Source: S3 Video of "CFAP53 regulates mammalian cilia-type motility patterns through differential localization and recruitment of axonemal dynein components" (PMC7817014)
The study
The authors made mice lacking CFAP53, a coiled-coil protein made in cells with motile cilia, and compared different types of motile cilia in normal and mutant animals, asking what the protein does in each.

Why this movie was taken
It is part of the description of cilia on the lining of the trachea, which are of the 9+2 type (with a central pair of microtubules) and occur many to a cell. Left panel: trachea from a normal mouse (Cfap53+/+). Right panel: trachea from a mutant mouse (Cfap53-/-). The tissue was dissected into culture medium and filmed at 25°C with a high-speed camera. The image is greyscale transmitted light with no fluorescent marker. Black lines that appear late in the movie are drawn by the authors to trace the shape of a cilium; they are not structures in the tissue. The caption gives 200 frames/s for 1 s (the methods give 500 frames/s for tracheal cilia). No scale is given.

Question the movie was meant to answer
How do tracheal cilia behave over time in each genotype, and do the two differ?

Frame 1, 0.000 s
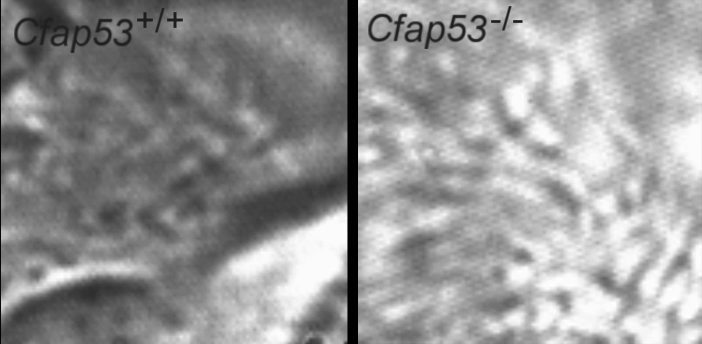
The multiciliated cells lining both tracheas carry dense fields of cilia, so loss of CFAP53 has not stopped these cells from building them. In the normal tissue the cilia make a fine mesh of short, overlapping streaks next to smooth, rounded tissue edges. In the mutant they appear as coarser streaks, some curved and lying side by side, though differences in focus, lighting and viewing angle could account for that.

Each cilium is a 9+2 axoneme rooted in a basal body. From other work, dynein arms on the nine outer doublets use ATP to slide neighbouring doublets, and linkages and the basal anchor turn sliding into bending. The central pair and radial spokes help decide which dyneins pull when, giving a fast, extended effective stroke and a curled recovery stroke. Neighbouring cilia beating in a shared direction move mucus toward the throat. Outer arms mainly set beat frequency, while inner arms mainly shape the bend.

The experiment asks whether this machine needs CFAP53, which might help to deliver or dock dyneins. Losing it could stop the beat, slow it, or reduce its amplitude. One instant cannot separate these: the curved mutant cilia could be caught mid-stroke or be standing still. At 25°C, even normal beating should be slower than in the body.

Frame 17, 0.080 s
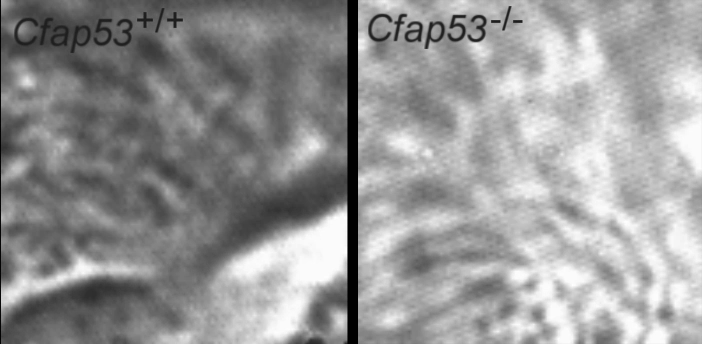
Cilia are moving in both tracheas, so CFAP53 loss has not paralysed this epithelium: the curved mutant cilia are not all standing still. In the normal tissue, cilia swing and rebend so quickly that their pattern is largely redrawn every 10-15 ms. Next to the tissue edge, a few line up as parallel streaks around 0.055-0.065 s and then tilt away, while the edge itself stays put, so the motion belongs to the cilia rather than to drifting tissue.

Mutant cilia shift more gradually. One curved bundle keeps nearly the same place and shape from about 0.015 s onward, while neighbours swing and lengthen into arched, parallel streaks. This fits a slower or smaller beat, but a pause between strokes or a different viewing angle could look similar, and no full cycle can be followed yet.

Some dyneins must still be pulling in the mutant. In other species, axonemes lacking outer arms can still beat slowly on inner arms, so partial outer-arm loss is a possible, untested explanation here.

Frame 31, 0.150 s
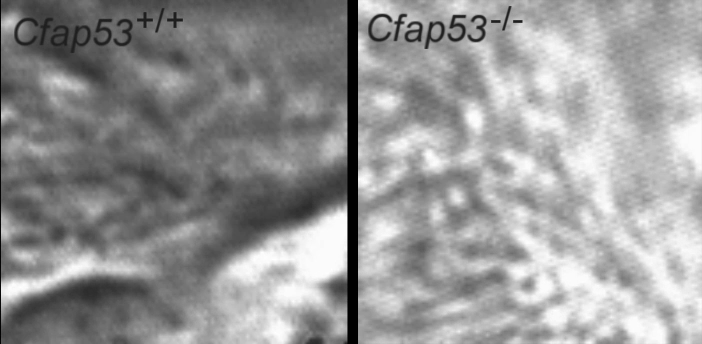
The normal cilia swing as a group: their streaks lie steeply at 0.080-0.105 s, then tilt until many run roughly parallel to the cell surface by 0.125-0.140 s, while a thin streak comes to span the notch between the two tissue edges from about 0.130 s. By 0.150 s the rest of the pattern has changed again. Neighbours leaning together suggests coordinated strokes, in other ciliated epithelia attributed largely to coupling through the fluid, but single cilia cannot be followed through a whole cycle.

In the mutant, the arched cilia straighten over about 25 ms into long, oblique streaks, then stay extended to 0.150 s. Farther from this fan, a dark bundle barely moves until about 0.125 s, then breaks into finer, crossing streaks. Mutant cilia therefore change shape, but slowly and with pauses. Weaker dynein drive could explain this, with unbending either active or partly elastic recoil; a pause that belongs to every beat could too. Uncertain frame rate affects the absolute times; the comparison holds if both were filmed alike.

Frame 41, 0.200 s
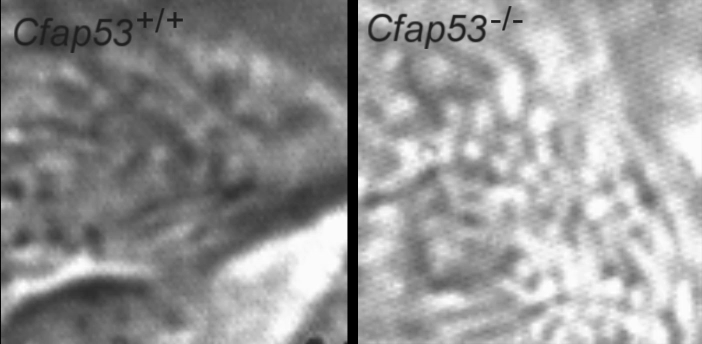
The normal cilia carry a hooked bend and then straighten it. Around 0.160-0.180 s one or more of them form a hook or U above the tissue edge. By 0.190-0.200 s that hook has gone, and streaks rise obliquely or lie beside the notch. This suggests a curled recovery running to its end, although stroke direction cannot be confirmed here. A few streaks by the notch change little, so not every normal cilium is redrawn every few frames.

The mutant fan ends its hold: its outer cilia stay long and oblique until about 0.165 s, bend partway along by 0.175 s, and are steeper and arched by 0.185-0.200 s. Behind them, lines break into dots, probably cilia crossing or tilting toward the viewer. Active rebending implies that dyneins still switch sides in the mutant. Nearby, an angular bundle and parallel cilia barely shift, so motility appears uneven, with groups moving at different moments.

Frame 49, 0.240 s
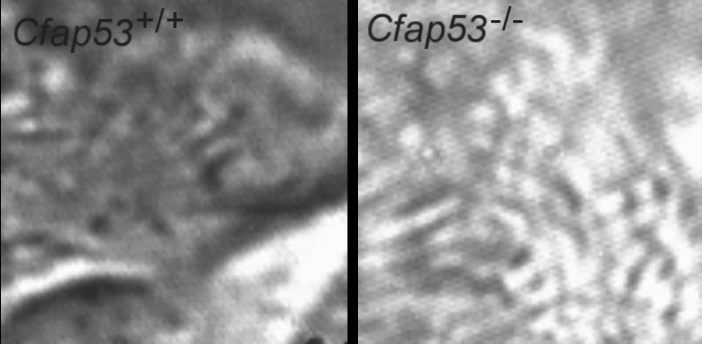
The mutant cilia that had held still now move, so that group was at least partly pausing rather than unable to beat. The angular bundle holds its shape until 0.205 s, then breaks into finer streaks by 0.215-0.220 s. Beside it, a long, arched cilium or bundle comes into view at 0.215 s, steepens, and fades by 0.235 s, while other cilia settle into parallel, oblique streaks that persist to 0.240 s. The outer fan loses its long lines for short segments, probably as cilia bend or tilt through focus. This is the busiest moment of the mutant field so far, after its quietest spell near 0.085 s. Dyneins evidently still drive bending; the hold could reflect late switching or simply a pause within each beat.

In the normal tissue, extended streaks give way to a fine mesh by 0.215 s, then short, hooked cilia by 0.235-0.240 s. These hooks stand nearer the notch than those of 0.160-0.180 s, so the interval between them need not be a beat. No full normal cycle has yet been seen.

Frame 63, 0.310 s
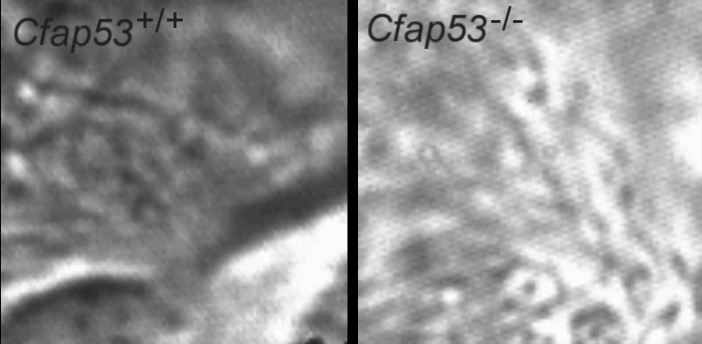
The mutant cilia complete a beat, because the whole field returns to patterns seen about 255 ms earlier. Parallel, oblique streaks hold until 0.250 s, then give way by 0.265 s to long arched cilia sweeping across the field, much as in the movie's first frames. The outer fan changes from short segments to a sinuous cilium or bundle by 0.265 s, then to long, oblique lines by 0.300-0.310 s, while the field near 0.300 s matches that of 0.040 s. One cycle of roughly 255 ms is about 4 Hz at the captioned frame rate, or 10 Hz at 500 frames/s. Dyneins therefore still bend and switch in a regular rhythm without CFAP53.

Normal cilia unhook by 0.250-0.265 s. Low streaks near the left tissue edge then hold until about 0.285 s, a small fan rises by the notch at 0.300 s, and a long, arched line crosses the field by 0.310 s. The area by the notch at 0.300 s most resembles the movie's start, so the normal beat may be similarly long, although this repeat is weaker.

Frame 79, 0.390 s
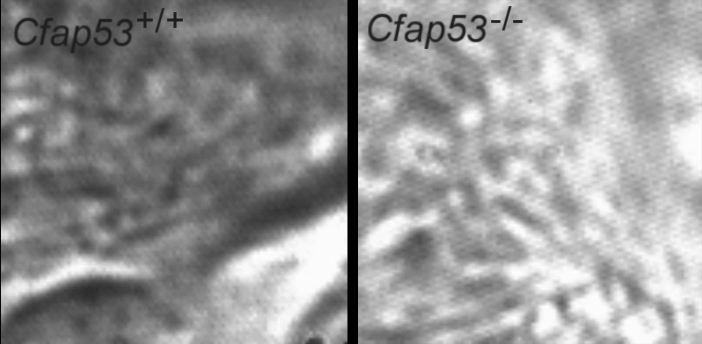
The mutant fan repeats its hold and release, which supports a slow but regular beat. Its long, oblique cilia persist from 0.310 to about 0.335 s, begin to bend lower by 0.350 s, and form broad arcs by 0.365-0.375 s before shortening or tilting out of focus by 0.390 s. The field near 0.345 s closely resembles that of 0.080-0.090 s, giving the same cycle of about 260 ms, and both moments are quiet across most of the field. The hold is therefore probably a phase of each beat, shared by neighbours, rather than a failure. Dyneins evidently still switch and bend the whole shaft.

Normal cilia swing oblique by 0.335-0.350 s and spread as a fan at the notch by 0.365 s; some then lie along the neighbouring tissue edge by 0.390 s. The fan at 0.365 s resembles the one present near 0.065 s, so it continues the rise seen at 0.300 s and the repeat is nearer 300 ms. Other normal cilia farther from the notch change little from 0.350 s, so neither field beats uniformly.

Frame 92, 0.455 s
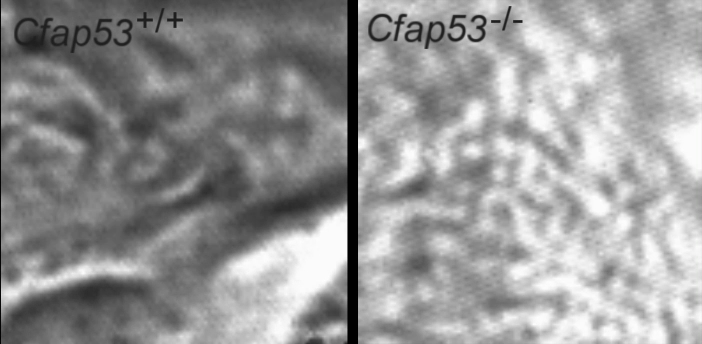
The normal cilia carry a curl along the epithelium and then open it, as expected of a recovery bend running toward the tip. A short hook appears above the tissue edge at 0.400-0.410 s, widens into a U at 0.420-0.435 s as it shifts toward the notch, and opens into an oblique streak by 0.445-0.455 s. A similar hook moved and opened here at 0.160-0.190 s, about 260 ms earlier. Behind it, long arched cilia sweep in side by side. Sliding is probably being released progressively along the shaft as the dyneins switch sides, although these may be several cilia in successive phases.

The mutant cilia re-extend and bend again on the same rhythm. The outer fan draws out into long lines by 0.400-0.420 s, then breaks into short, wavy segments by 0.435-0.455 s, as it did near 0.185-0.200 s. The two fields therefore cycle in about the same time, roughly 255-260 ms. That weakens the case for a slowed beat frequency and leaves bend size and speed within the beat to compare.

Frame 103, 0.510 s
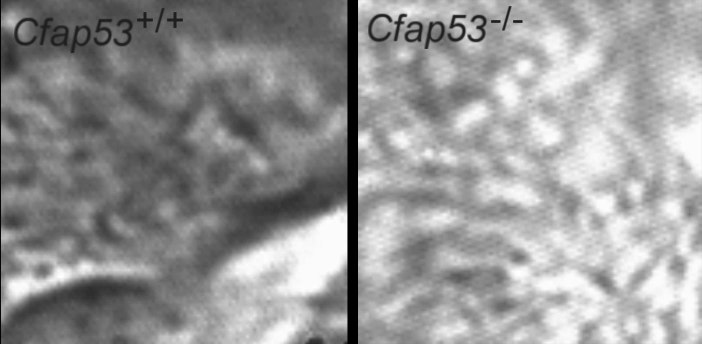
The mutant epithelium moves group by group, with some cilia barely shifting while others nearby reorient. A group of short, upright segments keeps nearly the same place and angle from 0.455 to about 0.490 s, then leans over by 0.500-0.510 s. Below it, arched cilia give way to long, nearly parallel ones lying low by 0.490-0.510 s. The outer fan shows long oblique lines at its margin at 0.465-0.480 s, then mostly short segments and dots. By 0.495-0.510 s the field again resembles 0.240-0.255 s and, more clearly still, the movie's first frames, so two beats of about 255 ms have passed. Dyneins still drive a regular beat here, and the staggered movement probably reflects groups at different phases.

Normal cilia pass from arches through a crossing mesh to aligned streaks at 0.475-0.480 s, some along the tissue edge by the notch, then disperse by 0.500 s. The small hooks near the notch at 0.495 s match those of 0.240 s, a repeat of about 255 ms. The two beat rates are therefore close, and the holds and stroke shape may separate the genotypes better than frequency does.

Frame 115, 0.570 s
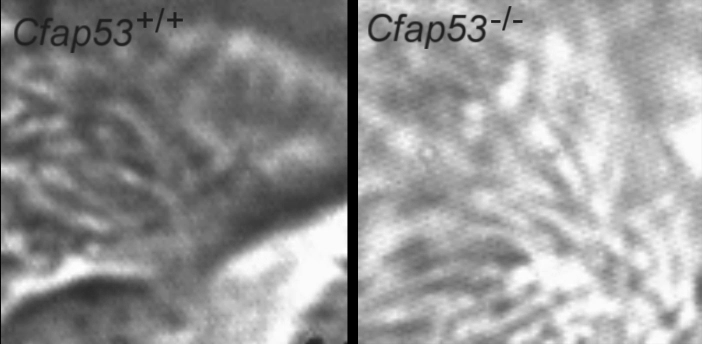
The mutant cilia go from a bent to an extended state, so dyneins without CFAP53 still build and release a large bend. At 0.520-0.530 s a long cilium or bundle in the outer fan arches over, its curve toward the free end and its lower part nearly straight. It blurs by 0.540 s, steep segments show beside it at 0.550 s, and straighter oblique cilia spread from a common base by 0.560-0.570 s. The same arch stood here near 0.260 s and at the movie's start, so the fan repeats about every 260 ms (about 4 Hz at the captioned frame rate). The low, arched bundle behind barely changes throughout; it moved most near 0.480 s, while the fan is most active now, so groups beat at one rate but out of phase.

The normal cilia pass from a fine mesh through small loops at 0.530-0.540 s to parallel, oblique streaks at 0.550 s and nested arches by 0.570 s. Several neighbours realign within about 20 ms, fitting coupled beating. The arched outer margin stays nearly still meanwhile, so its appearance alone is a poor marker of stroke phase.

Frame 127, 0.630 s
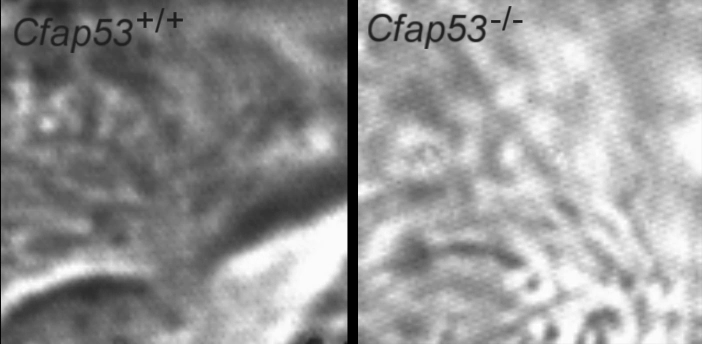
The low mutant bundle that had barely moved since about 0.520 s now partly lets go, so most of its cilia were pausing rather than paralysed. Its parallel arches persist until 0.600 s, then thin out by 0.610 s, leaving one arched cilium or tight bundle almost unmoved at 0.630 s, with dots and rings nearby that are probably cilia seen end-on. The hold lasted roughly 80 ms, about a third of the 255-260 ms cycle, and most of the field is quiet around 0.590-0.610 s, as it was near 0.085 and 0.345 s. No stroke need have been skipped; late dynein switching at the end of each swing would give such a regular pause. The outer fan breaks up at 0.590 s and has long, oblique lines again by 0.610-0.630 s.

Normal cilia curl into an elongated U above the tissue edge at 0.580 s, open by 0.590-0.600 s, and lie low and parallel by 0.620 s. The nearest earlier match to this U is about 0.320 s, again some 260 ms before. They change little from 0.620 to 0.630 s, so brief holds alone do not mark the mutant.

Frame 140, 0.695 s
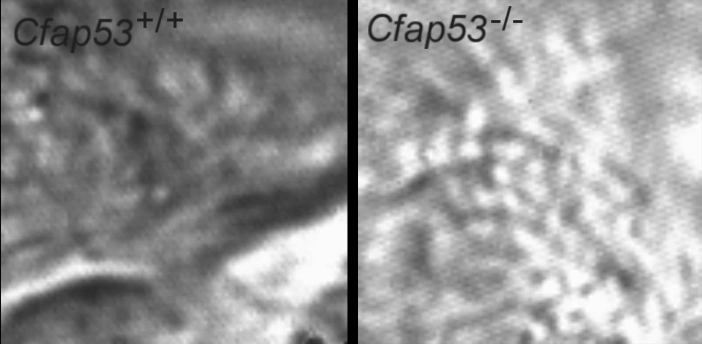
The normal cilia swing up from the surface as a coordinated group, slowly at first and then fast. Low, side-by-side arches change little to 0.650 s, tilt by 0.660 s, are clearly oblique by 0.675 s and steep by 0.685 s, then disperse by 0.695 s. Dyneins on one side of each axoneme probably take over along the shaft during this turn, while fluid coupling keeps neighbours close in phase. Streaks again lie along the tissue edge by the notch at 0.685-0.695 s, matching those of about 0.435-0.440 s, so cilia here repeat every 250-260 ms; those toward the outer margin repeat more slowly, near 310 ms.

The last arched mutant cilium or bundle fades by 0.650 s, so its hold of over 100 ms was probably also a pause, although loss of focus is possible. The outer fan stays extended to 0.650 s, then breaks into short segments by 0.675 s. Behind it, a low line becomes a broad arch by 0.685-0.695 s. Mutant dyneins therefore still bend whole groups of cilia, and holding low before moving is not unique to the mutant.

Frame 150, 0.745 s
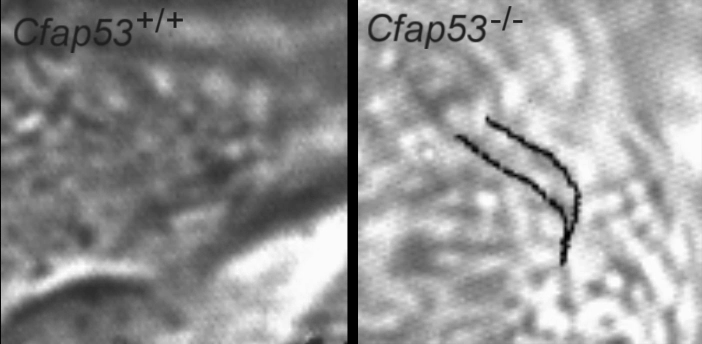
The mutant cilia keep bending without CFAP53, and the authors' first two traces allow one cilium's change of shape to be compared. Assuming the shared end of the traces is its base, the cilium is strongly bent in its middle third at 0.720 s. By 0.745 s the bend sits nearer the base, the outer shaft is straighter, and the tip has moved sideways by only about a fifth of the traced length. Some dyneins are probably still driving or resisting sliding, with slow progress in this phase, but two shapes do not give the full amplitude. Behind it, the broad arch holds to 0.710 s, then gives way to low, parallel streaks by 0.730-0.735 s. The margin of the outer fan draws out again by 0.730-0.745 s, about 260 ms after it did so at 0.465-0.480 s, so the beat persists.

Normal cilia gather into a dark, oblique line at 0.705-0.710 s and break into a fine mesh by 0.720-0.730 s. None is traced yet, so stroke speed and amplitude cannot be compared directly.

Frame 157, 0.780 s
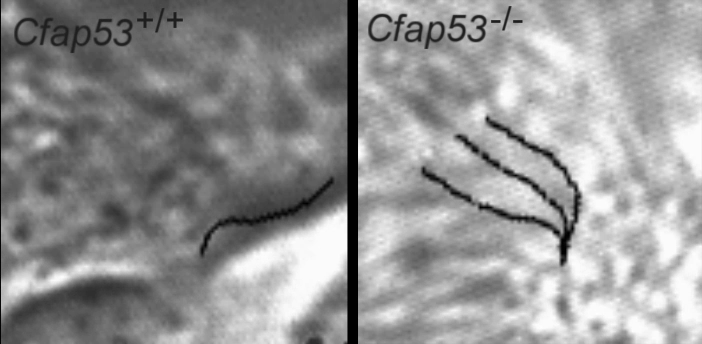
The mutant cilium continues its slow swing, with the shaft rotating mainly about its lower part. In the third trace, present by 0.765 s, the bend is tight near the presumed base and the outer shaft lies lower. The tip has shifted by about a quarter of the traced length since the second trace, slightly more than before. If the traces mark the cilium when they appear, the chord from base to tip has turned only about 30° in some 45 ms. Dyneins are probably still adding basal sliding, slowly, although elastic recoil or flow from neighbours could contribute. The outer fan again goes from long lines at 0.750 s to short segments and dots by 0.770-0.780 s, while low cilia behind it stay aligned.

The first normal trace, present by 0.770 s, shows a cilium turning sharply near its presumed base and lying along the tissue edge by the notch. Streaks settled against this edge at 0.685-0.700 s, and others lay just above it at 0.740-0.760 s, so cilia here probably wait near the edge before the next stroke. One shape gives no normal speed or amplitude yet.

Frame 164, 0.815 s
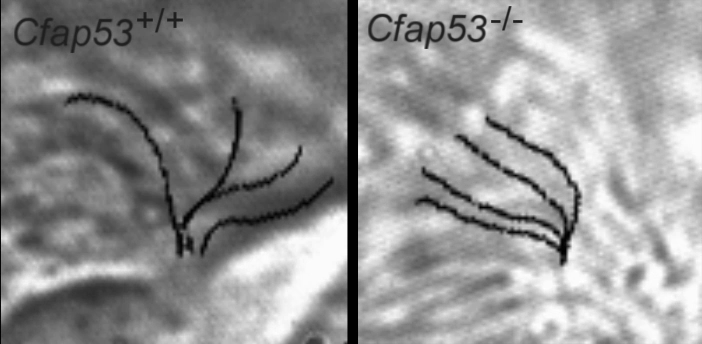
The normal cilium swings through a large arc that accelerates, giving the first direct comparison of strokes. Since its first shape at 0.770 s the base-to-tip chord has turned about 95° in roughly 45 ms: some 15° to 0.785 s, 25° more by 0.800 s, then more than half of the total before 0.815 s. The reverse bend near its base opens as the shaft rises, leaving one curve toward the direction of travel. Dyneins on one side probably take over progressively before driving whole-shaft motion. Arched neighbours align with the last trace from 0.805 s, consistent with coupled beating.

The mutant cilium adds a lower shape by 0.790 s, making only about 40° in 70 ms; no later shape follows by 0.815 s, perhaps the end of its stroke. This suggests a smaller and therefore slower swing within a beat of similar length, as weakened dynein drive would produce, though stroke phase and viewing angle may differ. A 70 ms swing in one direction fits easily into the 255-260 ms cycle of the mutant field.

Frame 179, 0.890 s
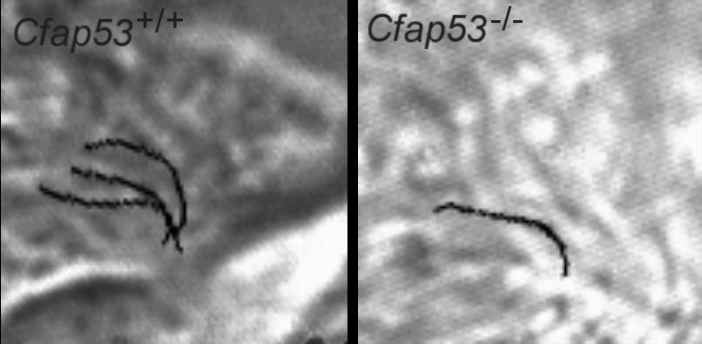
The normal cilium finishes its long sweep and starts back along a more bent path, so its beat is clearly asymmetric. Further shapes at 0.835 and 0.845 s take the base-to-tip turn to about 125° in 75 ms, the last 30° slower than the peak. The authors then restart their traces, probably to mark the reversal: by 0.850 s the cilium lies low with a tight bend near its base, and by 0.885 s the bend has widened along the shaft and the tip has been drawn back. Opposing dyneins are probably taking over from the base.

The mutant cilium gains no new shape from 0.790 s until its traces restart by 0.890 s, when it still lies low with a sharper basal bend. Many cilia around and behind it are also quiet at 0.830-0.885 s, as they were near 0.085, 0.345 and 0.600 s, so this hold of up to 100 ms appears to belong to each mutant beat. Weak drive and delayed switching could produce both the small swing and the long hold.

Both traced cycles remain unfinished, after about 115 ms in the normal cilium and 170 ms in the mutant, as expected if each takes about 260 ms.

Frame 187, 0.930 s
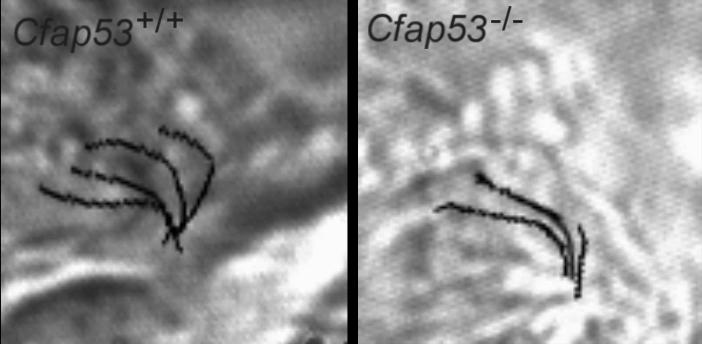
The normal cilium is recovering by sending its bend toward the tip, so the shaft returns base first with the tip trailing. By 0.910 s its lower half leans past upright, a sharp bend sits just over halfway along, and the outer part still points back. The base-to-tip chord has turned about 55° since the low shape at 0.850 s, slower than the forward sweep. Opposing dyneins are probably being switched on progressively from the base. The shaft rises well clear of the epithelium in this phase, so recovery is marked by its curl rather than by staying low.

The mutant cilium gains no new shape until 0.930 s, when its chord has risen only about 20° with the bend still near the base. This suggests weak or delayed reverse sliding. A short, upright trace added beside it may be a foreshortened or unfinished shape.

Neither traced cycle has clearly closed after about 160 ms (normal) and 210 ms (mutant); both are still shorter than the roughly 260 ms repeat of the surrounding fields.

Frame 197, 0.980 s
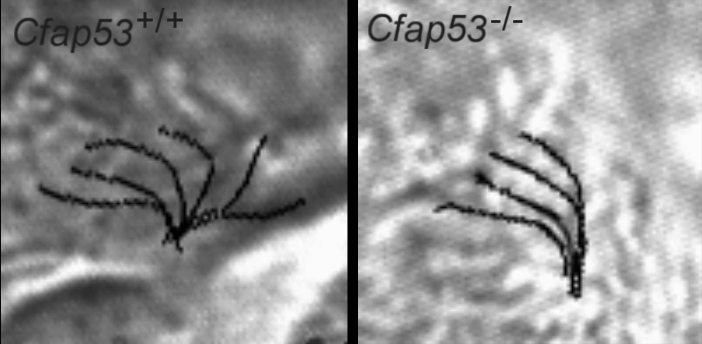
The normal cilium completes its recovery as its bend runs out along the shaft. By 0.945 s its base lies over with the outer part still upright, and by 0.965 s it lies along the tissue edge, near its first trace of 0.770 s. The base-to-tip chord has turned roughly 140° since 0.850 s, as expected if dynein switching travels from base to tip.

The mutant cilium recovers in small steps at 0.960 and 0.980 s. Its lower shaft straightens and the bend moves to about mid-length; the short upright trace proves to be part of the 0.960 s shape. Its chord has turned only about 45° since 0.890 s, and its shape again resembles that at 0.720 s. Its traced lower end has moved by about a quarter of its length, so the true base may be hidden.

The mutant return closes a cycle of about 260 ms, matching its field's repeat. The normal strokes take only about 195 ms, but no second forward stroke has begun, so this cilium probably rests before restarting; cilia by the notch repeat every 255-270 ms. Without CFAP53, beat frequency here is therefore similar, while the swing is about a third as wide, consistent with reduced, perhaps outer-arm, dynein drive.

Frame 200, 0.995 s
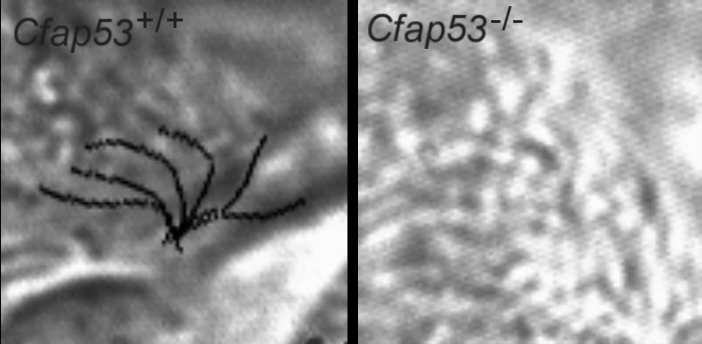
The mutant cilium may be waiting near the end of its recovery while its neighbours enter the busiest part of their beat. When the authors' traces are removed at 0.995 s, a curved segment and a shaft-like line lie close to the last traced shape from 0.980 s, so the cilium has probably moved little for 15 ms, though a neighbour could lie there. Low cilia behind it are rearranging about as fast as at any time in the movie, as they did near 0.235, 0.480 and 0.745 s, so this group keeps its rhythm of about 255 ms.

The normal cilium gains no new trace after 0.965 s, so its next forward stroke is not documented. Behind it, neighbours form short, parallel, oblique streaks by 0.990 s, so the surrounding cilia keep beating.

Overall, tracheal cilia remain motile without CFAP53 and beat at a similar frequency, but the traced mutant cilium makes a much narrower, and so slower-moving, stroke. Dynein drive is probably reduced rather than lost; one traced cilium per genotype and no direct view of the dynein arms leave the cause untested here.

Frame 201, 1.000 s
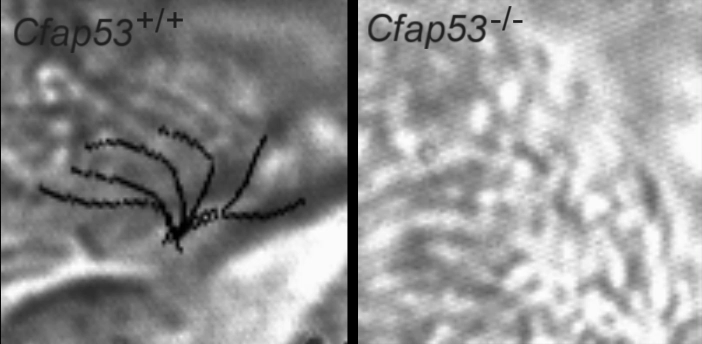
The mutant cilia are still beating strongly in the movie's last 5 ms, but not all move at once. Behind the traced cilium, low cilia merge from broken dark patches into smoother, nearly parallel arches, so neighbours are probably leaning together in the active phase of their beat. The short curved segment near the last traced shape thins and straightens slightly but stays in place, which weakly supports a pause before the next stroke. Dyneins may be building force there without yet triggering a switch, though 5 ms is too short to tell a hold from slow movement.

Among the normal cilia, fine parallel, oblique streaks sharpen behind the traces, so neighbours remain aligned. The movie ends before either traced cilium shows a second stroke. The mutant field as a whole has repeated its patterns beat after beat, so the rhythm is regular, but whether the narrow swing of this one cilium is repeated remains untested.

